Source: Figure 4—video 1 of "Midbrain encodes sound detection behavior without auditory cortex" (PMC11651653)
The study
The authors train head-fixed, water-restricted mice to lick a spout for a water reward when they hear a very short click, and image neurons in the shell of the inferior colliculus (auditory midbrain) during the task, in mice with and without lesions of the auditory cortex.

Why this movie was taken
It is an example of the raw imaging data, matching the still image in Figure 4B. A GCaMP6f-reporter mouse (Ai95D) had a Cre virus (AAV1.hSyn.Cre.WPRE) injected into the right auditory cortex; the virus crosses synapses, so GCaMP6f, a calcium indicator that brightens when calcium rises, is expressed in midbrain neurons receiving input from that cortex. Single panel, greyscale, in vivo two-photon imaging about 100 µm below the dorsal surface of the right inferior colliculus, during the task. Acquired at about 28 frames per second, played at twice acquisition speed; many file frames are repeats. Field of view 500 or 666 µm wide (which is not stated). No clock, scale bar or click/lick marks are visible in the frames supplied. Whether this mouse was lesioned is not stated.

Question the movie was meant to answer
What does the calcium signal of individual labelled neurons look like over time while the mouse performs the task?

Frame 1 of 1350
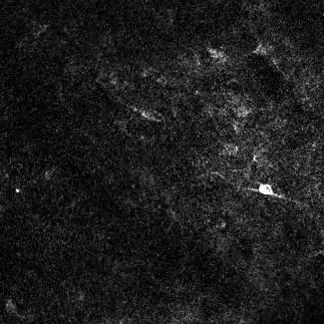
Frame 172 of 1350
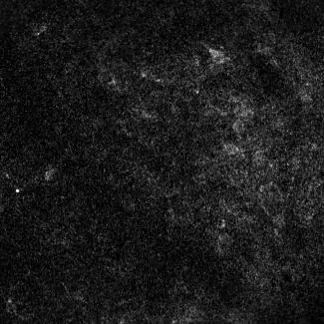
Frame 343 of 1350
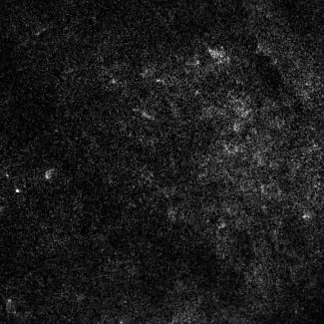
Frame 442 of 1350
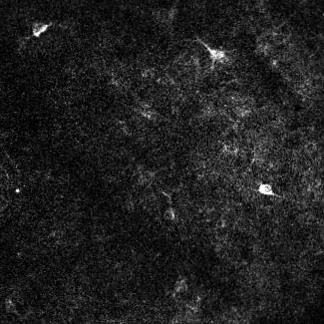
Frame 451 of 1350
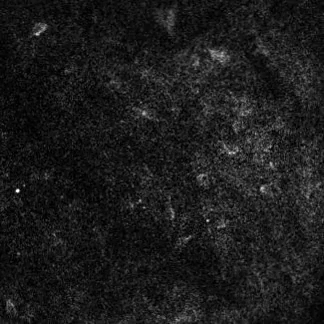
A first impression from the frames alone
Two distant shell neurons almost never fire together over the whole recording. Seen: the lone neuron is bright at 116, 478, 501, 1117 and 1194, when the plateau neuron is near background. The plateau neuron is bright at 424, 541, 655, 732, 809, 1232 and 1333, when the lone neuron is faint. My earlier measurement found both high in 2 of 450 sampled frames, where independence predicts about 31, and time-shifted records never gave fewer than 13. Inference: the cells may prefer opposite task phases or body states (waiting versus licking, still versus moving), or inhibition may link their inputs. Both probably receive cortical input, so the shared labelling would not imply a shared response sign. It is one pair in one recording, chosen after viewing.

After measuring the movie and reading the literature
Two midbrain neurons take turns being active
In one recording of the mouse auditory midbrain, two nerve cells about 0.2 mm apart were bright together in only 4 of 450 sampled frames, probably because the animal's behaviour drives one and quiets the other.

What cannot be tested comes first. The movie has no click, lick or movement marks, no second recording and no certain time scale, so the cause of the alternation is inferred. The claim covers one pair.

The observation is confirmed. The plateau neuron (P) and the lone neuron (L), about 215 µm apart, are both high in 4 of 450 sampled frames. Their correlation is -0.40, below every time-shifted version. Shuffling the order of P's active and quiet runs never gave fewer than 14 shared frames in 5000 attempts, and each third of the movie shows the deficit. Because the pair was chosen after viewing, I compared 366 pairs: family-wise p is 0.06 by correlation and 0.02 by overlap.

There is a sequence. Fourteen of 18 L bursts end near a P onset, but only 12 of 17 P onsets follow an L burst. L's fall precedes P's rise in 10 of 12 measurable events, though the measurement favours a lead. It is not a toggle: both cells are quiet in 186 frames.

Focal-plane movement contributes. The plane index is raised in 5 of 5 long P plateaus, and L loses resting brightness when the plane moves. Restricting to steadier frames keeps the exclusion at three cut-offs. At the strictest it is 3 against 6.6 expected and no longer significant. At nine onsets with a steady plane, L still falls in eight (p 0.009).

The best explanation is one behavioural signal of opposite sign in the two cells. Two other cells rise with P and avoid L; a third goes with L and avoids P. The source paper plots the required types, cells excited and cells suppressed on hits, with and without auditory cortex. Mice also lick between trials, which might explain short P events. Against this, only 4 of 11 short events show a plane shift and 2 of 11 recruit the P-allied cell at (40,27), and L is silent for one long period when P is only intermittently active. Inhibition is untested.

The source paper, as far as read, analyses no simultaneous pairs. Earlier studies found movement-excited and movement-suppressed colliculus neurons intermixed. Two such cells imaged together would be expected to take turns. The finding is real but a new example of a known kind. What remains is whether L carries a waiting or anticipation signal; lick and click times would decide.

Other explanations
1. Focal-plane movement dims L during P plateaus: contributes; about 10% as main cause. For: index against L r -0.49; raised in 5 of 5 long plateaus; L falls below resting level in plateaus (about 27 against 43). Against: with the index under 0.2, 0.15 and 0.1, overlap is 4 against 28.8, 21.9 and 13.8 expected, below every shift (0/300, 0/271, 0/231). Strictest cut (under 0.05): 3 against 6.6, 19 of 163 shifts as low, so not significant. At 9 onsets with a steady plane L still drops (p 0.009), in 8 of 9. The index may contain some background activity.
2. Chance or selecting the pair afterwards: about 10%. For: family-wise p 0.06 by correlation. Against: overlap p 0.02; each third agrees.
3. Inhibition, direct or through shared inputs: about 13%. Cannot be tested here. Against P directly silencing L: L's half-fall precedes P's half-rise in 10 of 12 measurable events, median 6 file frames; 1 tie, 1 reversed. That measurement starts from L's peak before the onset, so it favours a lead. It does not exclude L-linked inhibition of P or shared inhibition.
4. Neuropil subtraction or display: under 2%. Raw r -0.398, corrected -0.403.

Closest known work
Nearest: PMC11651653 (source, opened): same task and cell class, opposite-sign trial-averaged responses. Left as new: moment-by-moment exclusion of one simultaneously imaged pair, with L bursts ending near P onsets.
PMC6769006 (opened in passages): two-photon imaging of shell layer 1; locomotion enhanced 71% and suppressed 29% of excitatory cells in the same fields, with pairwise correlations within these groups. Differs: locomotion, no task, no exclusive pair in passages read.
PMC7004561 (opened in passages): 53% of units up, 23% down in locomotion, some before movement. Electrophysiology, no task.
PMC12964220 (opened in passages): 44% up, 22% down in deaf walking mice; feedforward inhibition suggested. No task.
PMC11778927 (abstract only): monkey, sensory prediction and reward prediction error.

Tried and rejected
Lateral drift: none seen. Neuropil correction: no change. First plane index used frames with P partly active; replaced by one from P-silent frames with P- and L-correlated pixels masked. Removing five background components left r -0.37; two or three left about -0.26. Strict toggle: rejected (neither high in 186 of 450). Real-time rate: half decays of 3 to 12 file frames did not settle it. Neighbour of L at (64,178), r -0.43: it lies in L's surroundings, so background-ring artefact suspected. P directly silencing L: disfavoured by timing, though that measure favours a lead. Correction: my first draft gave an upper range for the run-shuffle that I had not measured; removed.

